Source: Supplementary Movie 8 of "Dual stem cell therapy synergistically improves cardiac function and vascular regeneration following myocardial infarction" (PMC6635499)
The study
The authors treat infarcted rat hearts with injected cardiomyocytes derived from human induced pluripotent stem cells (hiPSC-CMs) and an epicardial patch loaded with human mesenchymal stem cells (hMSCs). They also use cell culture to test how hMSCs and their secreted factors affect other cells.

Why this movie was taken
It is the culture-alone condition of a cardiomyocyte migration assay; companion movies show co-culture with HUVECs or hMSCs. Green is GFP made by the hiPSC-CMs, over a grey transmitted-light image. Cells were grown in a two-well culture insert (2 × 10^4 cells per well), which was removed after 36 h, then kept in RPMI with 2% FBS at 37 °C. Single panel, live Lumascope imaging; methods give 3 min intervals, but it is unsure that this holds for the file's frames. The printed clock runs from late afternoon on 14 October to about 02:03 the next day, roughly 9 h. No scale is given.

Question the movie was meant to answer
Do hiPSC-CMs cultured without another cell type move, and if so, how far and in which direction?

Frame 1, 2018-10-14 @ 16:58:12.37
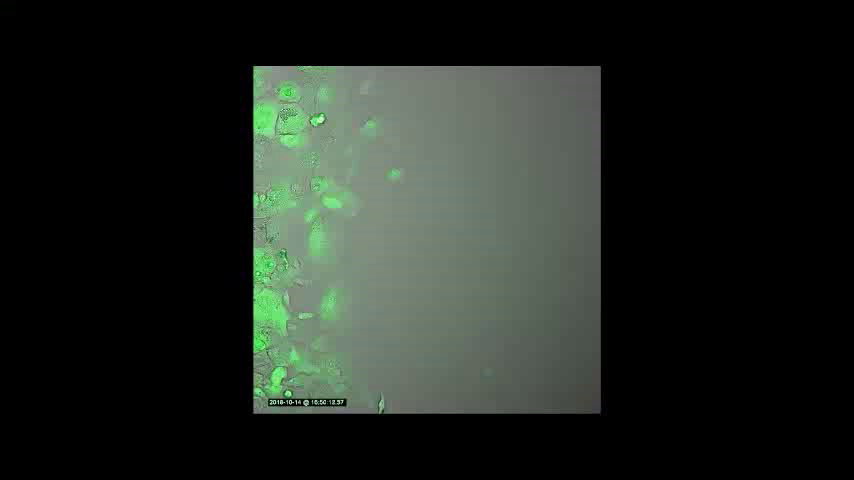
These are human iPSC-derived cardiomyocytes at the free margin of a culture, facing bare substrate exposed when the insert was lifted. Unlike a scratch, removing an insert creates an edge without deliberately tearing cells, so any advance should owe more to open space than to injury signals. In other work, such cells are immature and fetal-like: they beat through sarcomeres anchored to adhesions and to N-cadherin junctions, which tend to hold them in place, yet they retain some capacity to spread and crawl by actin-driven protrusion. With no HUVECs or hMSCs to supply attractants, this condition tests their baseline motility and whether it has a direction; the 2% serum should also limit growth-driven expansion.

At the start, the population is densest away from the gap, where broad, flattened, GFP-positive cells abut one another, and it thins into separate cells at a ragged margin. GFP varies widely between cells, probably reflecting expression level and cell thickness; faint cells could be weak expressers or non-myocytes. A few small, rounded, bright cells may be poorly attached or dying. Several isolated cells, including a slender spindle-shaped one, already lie ahead of the main group, but one frame cannot show whether they crawled there or simply settled there. Most of the gap is empty.

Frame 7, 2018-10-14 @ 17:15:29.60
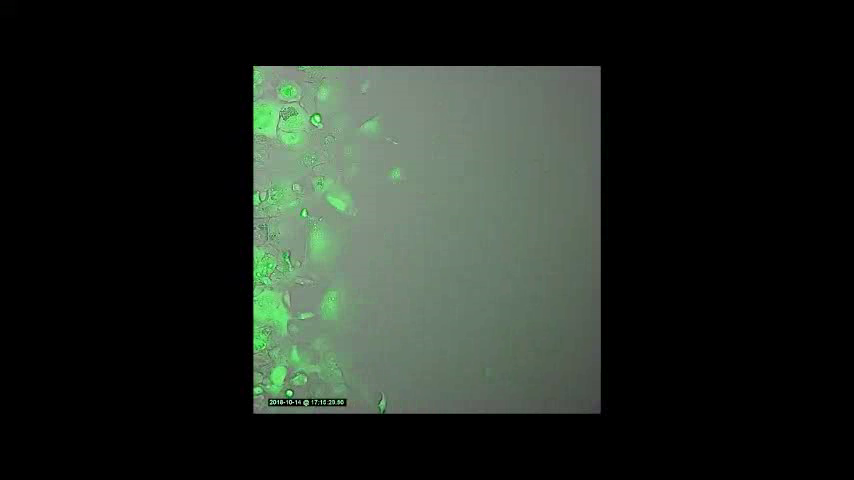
The margin has not advanced over these 25 minutes (the printed clock opens at 16:50); instead, individual small cardiomyocytes lose their spread shape while the population stays put. Just behind the edge, a small GFP-positive cell pulls abruptly, between about 17:00 and 17:05, into a compact, brighter body. Actomyosin contraction with adhesion release would do this; early rounding before detachment or death is also possible. GFP brightening here probably reflects a thicker cell, not new expression. Fine specks lie on its former gap-facing side, but some were already there at 16:55, so they are not simply retraction remnants.

Farther along the culture, beside a rounded cell, a second small cell draws up between 17:10 and 17:15 from a faint, flat shape into a lumpy body, the same kind of change.

A bright edge cell near the first holds its long axis oblique to the gap. An isolated cell ahead looks more angular and pointed, but the image sharpened over this interval, so a new protrusion is uncertain. The broad, abutting myocytes hardly move, as expected if junctions and adhesions hold them.

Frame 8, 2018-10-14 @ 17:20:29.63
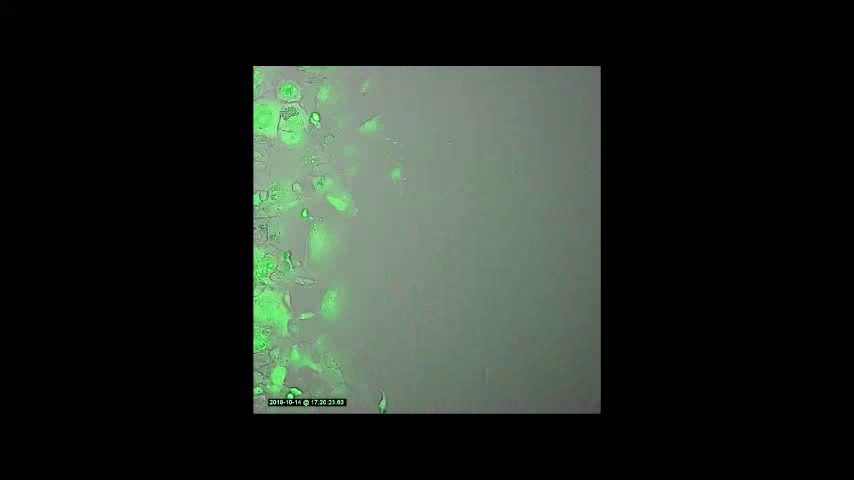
The margin still holds over these roughly five minutes, and the fastest movement runs along the culture rather than into the gap. A small, compact GFP-positive cell behind the edge shifts about one cell diameter, mostly parallel to the margin and slightly away from the open space, and now lies beside a rounded neighbour. That pace seems too quick for ordinary cardiomyocyte crawling, so this cell is probably weakly attached and either recoiling after adhesion release or drifting. With only two time points, one cell detaching while another settles cannot be excluded.

Just above its former position, a bright cell now shows a tapered process pointing obliquely toward the gap. Actin-driven extension would explain it, but a faint band already lay there, so the process may partly be clearer rather than new. The cell body has barely moved.

The cell that contracted earlier remains compact in place, neither respreading nor detaching. The broad myocytes and the isolated cells ahead make no clear progress.

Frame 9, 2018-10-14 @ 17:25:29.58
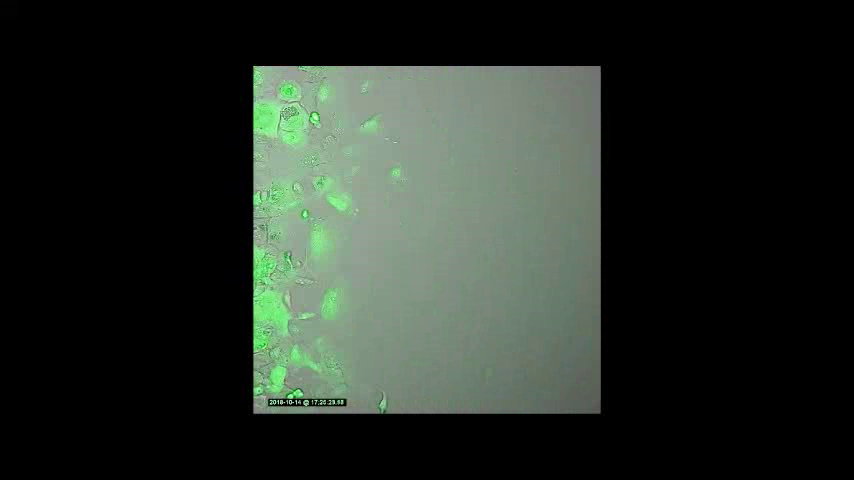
The cardiomyocyte population stays in place over these five minutes. The broad myocytes keep their outlines and shared borders, and neither the edge cells nor the isolated cells ahead gain ground, so open space alone has not yet drawn out measurable advance. That is too short a time to rule out slow crawling.

The clearest change is in the small, loosely attached cell that had shifted along the culture. It now sits with its rounded neighbour as a tight cluster of two or three smooth, bright lobes, where it was flatter and irregular before. Its fast displacement has stopped, and further loss of adhesion with cortical contraction probably rounded it up. Large blebs, or a late division, could look similar; the lobes cannot be assigned to separate cells here.

The tapered process nearby persists without clear lengthening, which makes it more likely a real, stable extension than a focus effect. The cell that contracted earlier remains compact, with specks still beside it and no sign of respreading.

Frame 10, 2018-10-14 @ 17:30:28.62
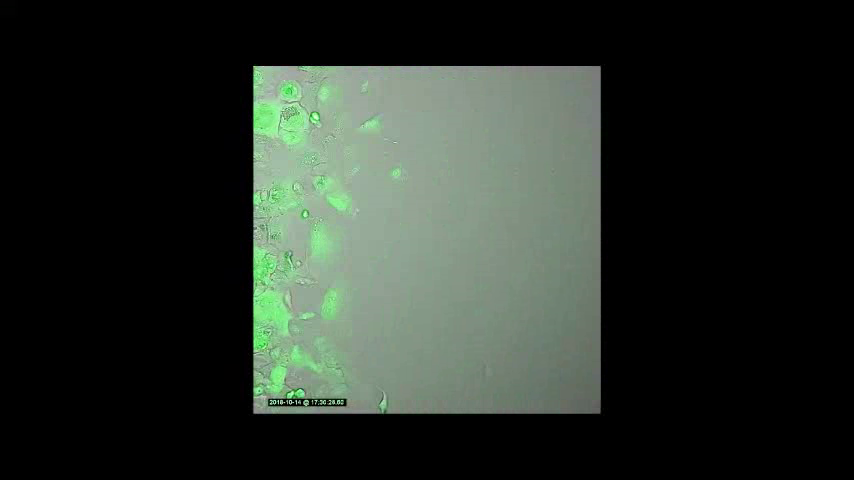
The cardiomyocytes again hold position over these five minutes: the broad myocytes keep their borders, the edge cells keep their outlines, and no cell moves measurably into the gap. With the margin now static for about 40 minutes, any unaided crawling must be slow relative to cell size, consistent with adhesions and cell-cell junctions outweighing protrusion.

The slender, isolated cell ahead of the culture carries a fine process at its tip that curves back toward the population. It stands out better now, but it reaches no farther than it did five minutes ago and a curved tip was already visible soon after 17:00, so the cell is holding an existing, probably actin-based extension rather than growing a new one. Its body stays put. The sharper points on another isolated cell deserve the same caution.

The rounded cluster remains lobed, its lobes slightly rearranged, without respreading. The contracted cell also stays compact beside the specks, so its rounding is sustained rather than a brief contraction.

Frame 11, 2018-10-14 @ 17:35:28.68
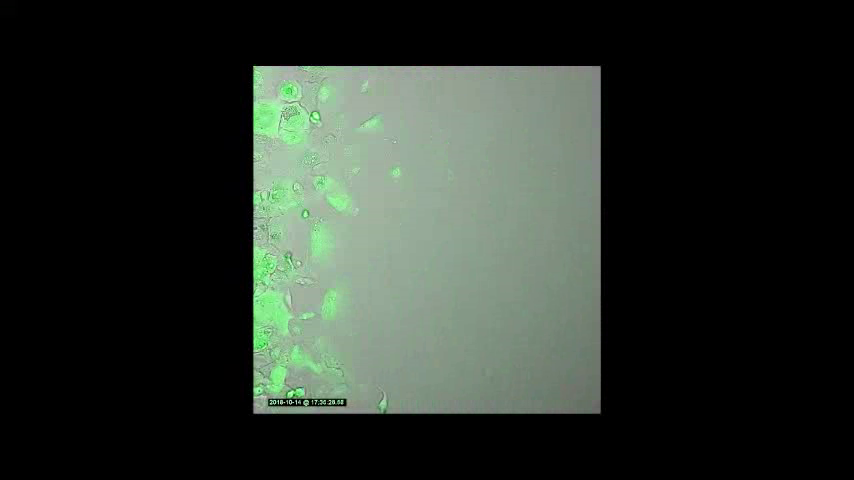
The cardiomyocytes did not visibly change over these five minutes. The broad myocytes keep their shared borders, the margin stays where it was, and the isolated cells ahead gain no ground. Small differences in cell outline and GFP haze are no larger than the frame-to-frame image variation, so they are not evidence of spreading or new expression.

The slender cell ahead keeps its fine, curved tip process while its body stays in place. That persistence makes the process more likely a real structure than a focus effect, but it shows neither growth nor traction: a thin process can remain anchored without pulling the cell body along. The rounded cluster and the compact cell behind the edge also hold their shapes, without respreading or detaching. So far, then, individual cells have contracted or changed shape without any directed advance of the population; movement over hours remains untested.

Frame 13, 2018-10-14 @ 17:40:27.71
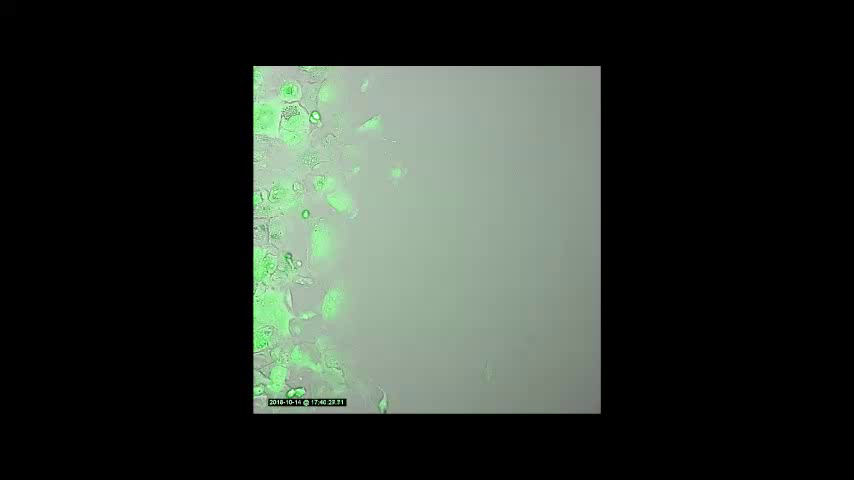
The cardiomyocyte population still makes no advance over these five minutes. The broad myocytes keep their shared borders, and the bodies of edge and isolated cells stay in place, so adhesion and junctions continue to outweigh any net pull into the gap.

The best candidate for activity is a thin cell margin. At the gap-facing end of the oblique, bright edge cell, a small pale spot now appears as a broader, irregular fringe. It could be an actin-driven ruffle probing the substrate without yet generating traction, although fine transmitted-light detail sharpened across the field, so some of it may have been present already. The compact isolated cell ahead seems to gain short projections around its GFP-positive body, but image compression could produce these, so they are not yet evidence of filopodia.

The same caution applies to a faint, spindle-like object far out in the gap: it may be a thin cell with little GFP or debris, and a faint spot already lay there at the start, so it is not evidence of arrival. The contracted cell and the rounded cluster have not respread.

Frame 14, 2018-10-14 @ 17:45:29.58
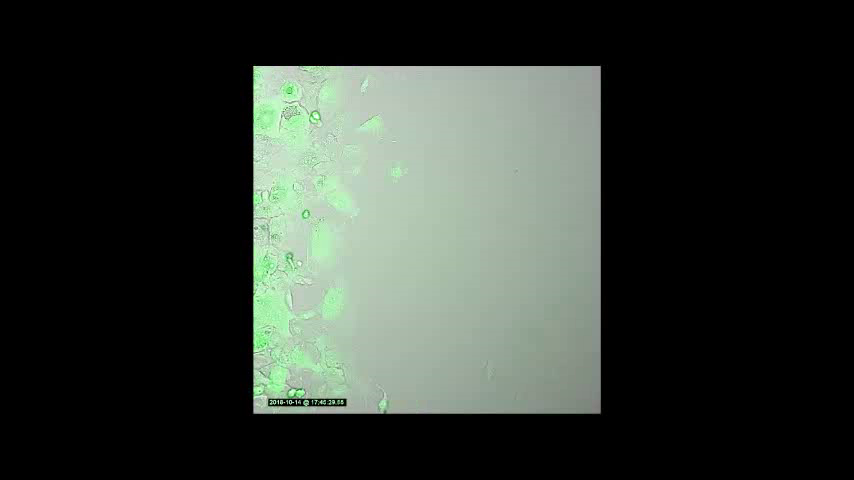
The cardiomyocyte population still holds its ground. The broad myocytes keep their shared borders, and the edge and isolated cell bodies stay in place, so nearly an hour of access to open substrate has produced no measurable advance. GFP looks paler in many cells, but the empty gap also brightened, so this is not evidence of reporter loss.

The clearest change is in the rounded cluster, which now resolves into two smooth, similar-sized spheres pressed together. This fits the small, loosely attached cell having rounded up against its neighbour, with cortical tension smoothing both. Two equal spheres could also be daughters of a division, but no mitotic stages were seen, and two bodies already lay there earlier.

The pale fringe on the oblique edge cell persists, though its outline differs. It is probably a real thin margin, perhaps probing the substrate, but it does not pull the cell body forward. The compact isolated cell's apparent projections remain too close to the limit of the image to count as probing. The faint spindle-like object in the gap also persists, without clear movement.

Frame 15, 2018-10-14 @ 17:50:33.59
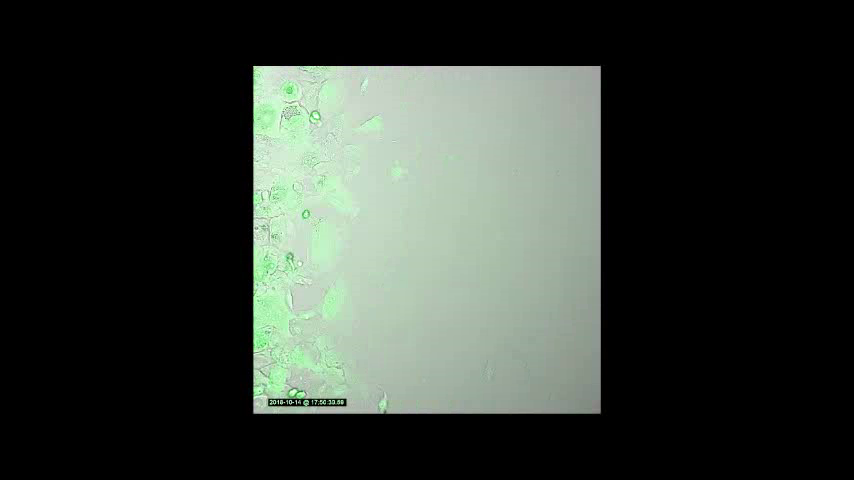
The cardiomyocyte population made no measurable advance over these five minutes, so an hour at open substrate has still not drawn out directed movement. The broad myocytes keep their shared borders, the contracted cell stays rounded beside the specks, and the isolated cell bodies hold their places ahead of the margin.

The oblique edge cell looks paler and more streaked. Flattening would thin the cell and dilute its GFP signal this way, but the transmitted light has been brightening over the whole field, empty gap included, and washes out GFP contrast in all the edge cells. Its outer limit also did not move forward, so neither spreading nor reporter loss needs to be invoked. The compact isolated cell shows no projections that can be told from image noise.

The paired spheres remain pressed together and tilt slightly relative to each other. They have neither separated nor respread, which fits weakly attached, rounded cells, and a small passive shift would be enough to explain the tilt.

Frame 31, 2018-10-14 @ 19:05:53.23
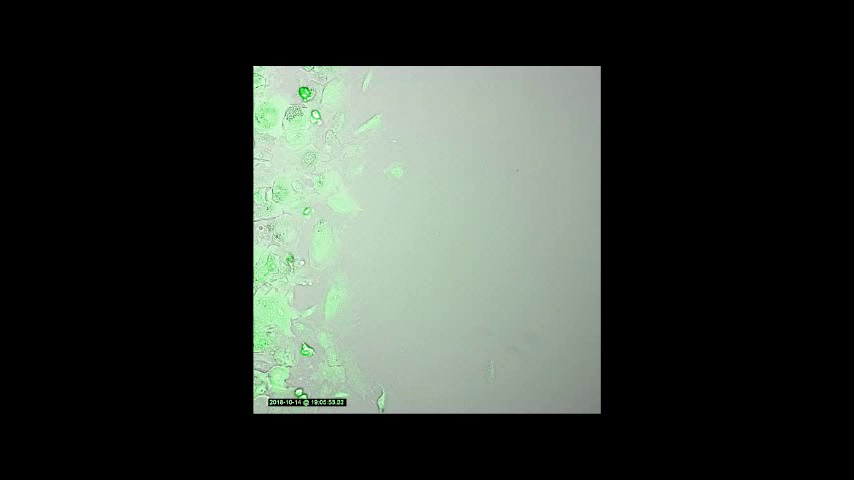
The culture loses two spread cells to abrupt rounding during these 75 minutes, while the margin makes no advance. Near the far end of the culture from the paired spheres, a round, spread cell collapses between 17:55 and 18:05 into a compact, GFP-bright body displaced slightly toward the gap. Then the flattened, elongated myocyte whose tapered process pointed at the gap contracts within about five minutes, between 18:20 and 18:25; it stays compact with an irregular, changing outline and shifts slightly deeper into the culture. Its process was therefore no start of crawling. Neither cell respreads. Actomyosin contraction with adhesion loss would explain this, concentrating existing GFP into a thicker body; mitotic rounding fits less well, since neither divides. The cell that contracted at 17:05 gains a small pale bleb from about 18:25, so its rounding is probably not reversible.

Ahead of the culture, an isolated wedge-shaped cell lengthens by about a third and thins, extending rearward while its gap-facing tip stays in place. Thin, faintly fluorescent sheets near the lower margin show fine streaks toward the gap, perhaps lamellae, but sharper detail makes real extension uncertain. The compact isolated cell shows pointed margins, though its body has not travelled.

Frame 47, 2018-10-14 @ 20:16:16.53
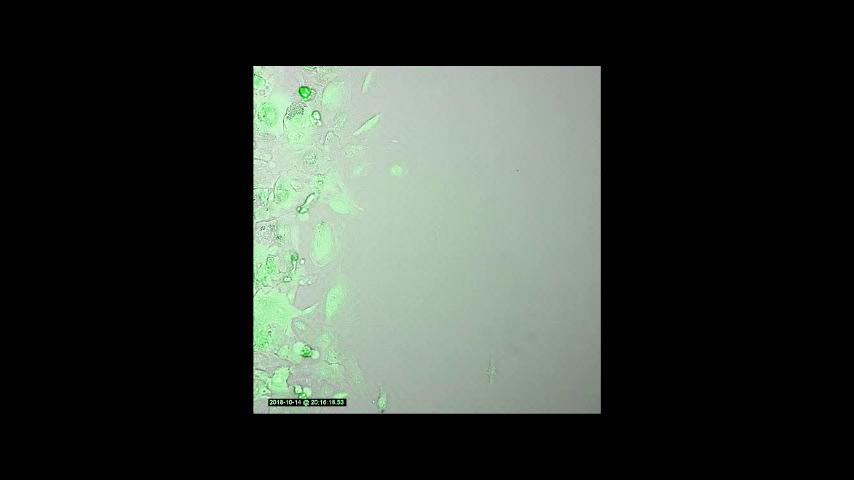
Several rounded cardiomyocytes now appear to be dying, while the population makes no measurable advance. The collapsed cell above the paired spheres passes from an irregular, compact body to a ring of small blebs by about 19:41, then inflates large, pale blisters that persist to the end, around a dense, GFP-bright core. One of the paired spheres also pushes out a pale blister, from about 19:26. Contraction would first detach membrane from the cortex; persistent swelling suggests failing volume control, as in late apoptosis or necrosis, though no death marker confirms it. The other collapsed cell becomes rounder and smoother, without comparable blisters.

Behind the oblique edge cell, the cell that contracted at 17:05 keeps its compact shape while its pale bleb enlarges. Between about 20:06 and 20:11, a smooth rod appears attached to it, pointing obliquely toward the gap. A flat neighbour contracting against it explains this best, because the compact body and its bleb are still there at one end of the rod.

Ahead of the culture, the wedge-shaped cell thins further into a spindle about three times longer than wide, its gap-facing tip still in place. Shape remodelling therefore continues, uncoupled from migration.

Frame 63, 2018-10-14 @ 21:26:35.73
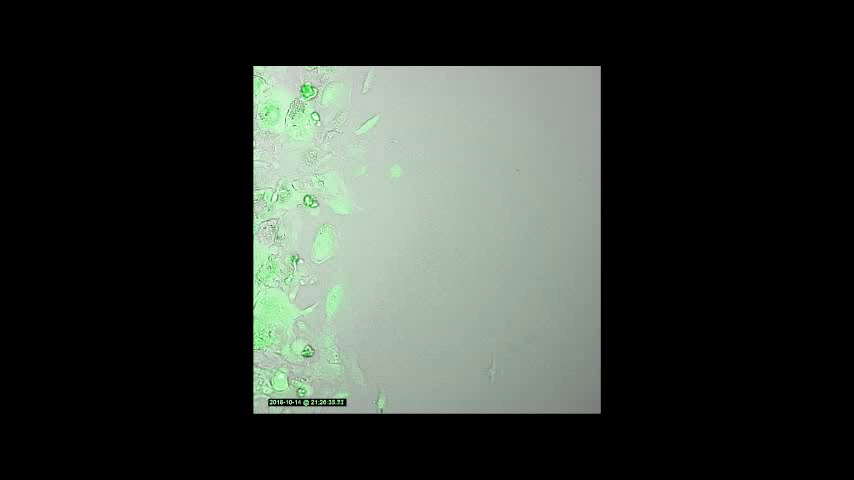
The cardiomyocytes keep losing spread shape one by one, while the population still makes no measurable advance. The rod behind the oblique edge cell rounds up between 20:16 and 20:21 near its gap-facing end, trailing a thin retraction fibre, and two bodies with a pale bleb now lie together there. The compact cell and its bleb move with it, about two body widths in five minutes, so this fast shift is passive transport by a contracting neighbour, not crawling; the pair then drifts slightly back.

The collapsed cell at the far end from the paired spheres holds a smooth outline until about 21:16, then becomes knobbly with small blebs, so it may be following the first blistered cell after a delay. That cell loses its gap-facing blister, keeps the one facing the culture, and its core shrinks while the core's GFP falls by roughly 40%, which fits leakage through a ruptured membrane, probably late death. One of the paired spheres breaks into a ragged cluster between about 20:21 and 20:41. Near it, deeper in the culture, a large spread cell begins to round by 21:26.

The spindle-shaped isolated cell starts to shorten again. The faint spindle far out in the gap now shows a central body and two thin processes, favouring a cell over debris, but it has not travelled.

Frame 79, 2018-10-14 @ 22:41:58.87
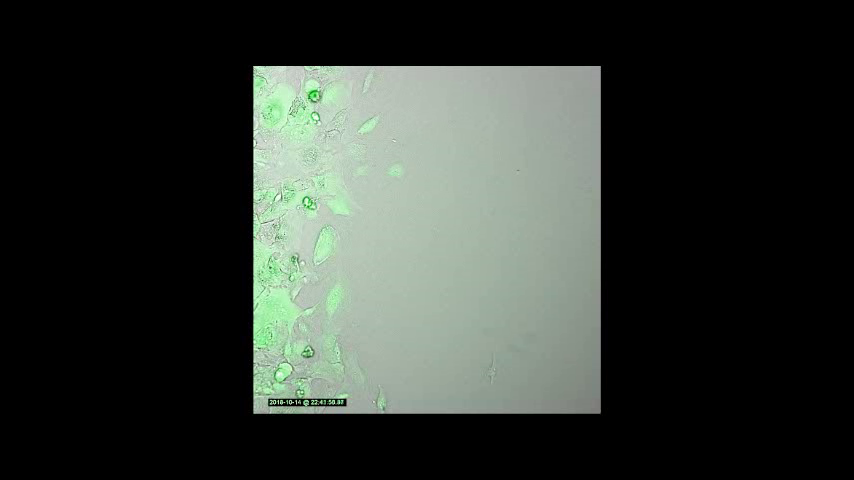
Cell deterioration now repeats in the same order in another cardiomyocyte, while the population still makes no measurable advance. The collapsed, knobbly cell at the far end of the culture pushes out a pale blister by about 21:41. The blister enlarges by 22:06 and persists, while the GFP-bright body condenses into a rounder, denser core. This supports the earlier suggestion that it was following the first blistered cell: blebbing, then membrane ballooning as volume control probably fails. In other cells, apoptosis can begin with blebbing and end in membrane ballooning and lysis, called secondary necrosis (PMC5216131); without a death marker, apoptosis and primary necrosis cannot be separated here. The first cell keeps its dense core.

Deeper in the culture than that first cell, the large cell that had begun to round pulls away from its surroundings by about 21:31, turns ragged, shrinks, and ends smooth and elongated, with a bright lobe. It may be another cell losing adhesion, or two overlapping cells.

The large oval edge cell draws its rear into a narrower taper, and the isolated cell that had stretched into a spindle shortens again from its rear; neither gains ground. Tension is reshaping attached cells without sustained crawling. The spindle in the gap stays put.

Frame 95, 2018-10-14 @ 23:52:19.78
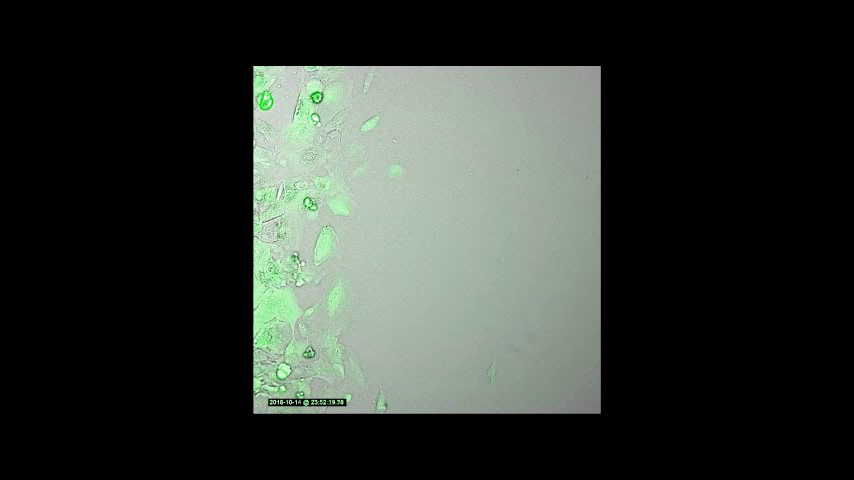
A broad, junction-bound cardiomyocyte fails abruptly deep in the culture, showing that collapse is not confined to small or loosely attached cells. This large GFP-positive myocyte stays spread through 23:17, peels back from one side by 23:22, and at 23:27 hangs as a star-shaped remnant still attached to its granular neighbour, which lies between it and the blistered dying cell. By 23:32 it has let go and become a compact, GFP-bright body deeper in the culture, exposing substrate where it lay. Actomyosin contraction with adhesion loss would concentrate its existing GFP; dying is likely but unproven, and it does not respread.

The granular neighbour then presents a sharp, bulging edge that straightens by 23:42 and stays taut at 23:52. Losing the opposing pull of their shared contact could let tension draw this free border straight. In the 20 minutes after the collapse, neighbouring cells do not fill the vacancy, so newly available space again draws no rapid crawling.

At the outer margin, the oval edge cell shows a thin fringe toward the gap, perhaps a lamella or thin cytoplasm left as its body narrows. Neither it nor the isolated cells make measurable advance.

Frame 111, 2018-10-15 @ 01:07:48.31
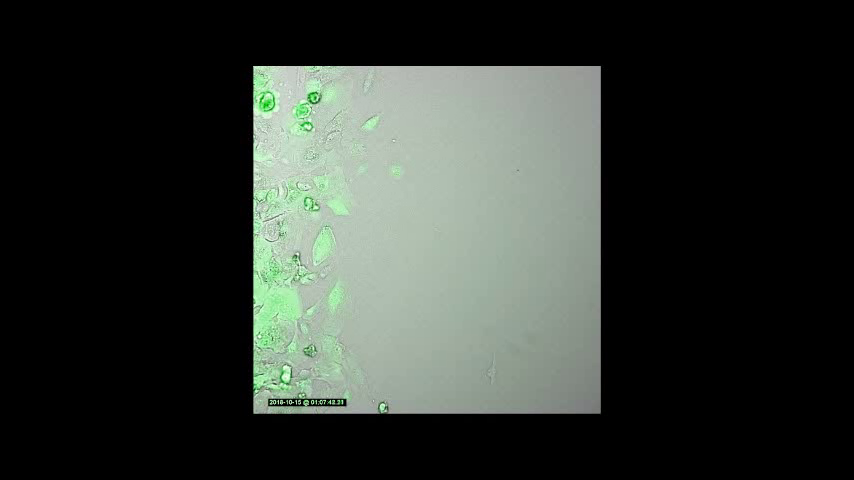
Cardiomyocyte collapse now spreads to a neighbour, while the population still makes no measurable advance. The granular myocyte beside the recently collapsed broad cell narrows from about 00:07, pulls in its tapered end by 00:27, and is round by 00:42. By 00:57 it wears a ring of blebs. Its taut edge was therefore probably at least partly the start of its own contraction, not only a response to a lost junctional pull. As it retracts, the small rounded cell with a pale bleb beside it is carried along the culture, nearly parallel to the margin, by about one and a half body widths between 00:02 and 00:17. It moves with the retracting end and stops once that end lets go, so the shift is passive.

The broad cell stays smooth until about 00:42, then blebs by 00:47, more than an hour after collapsing. This again places contraction before membrane failure, favouring death over reversible rounding, though no marker confirms it.

The slender isolated cell ahead of the culture also collapses, between 00:22 and 00:27, losing its process and staying compact. Neighbour contact is thus not required; stress or weak adhesion could contribute, but the trigger is unknown.

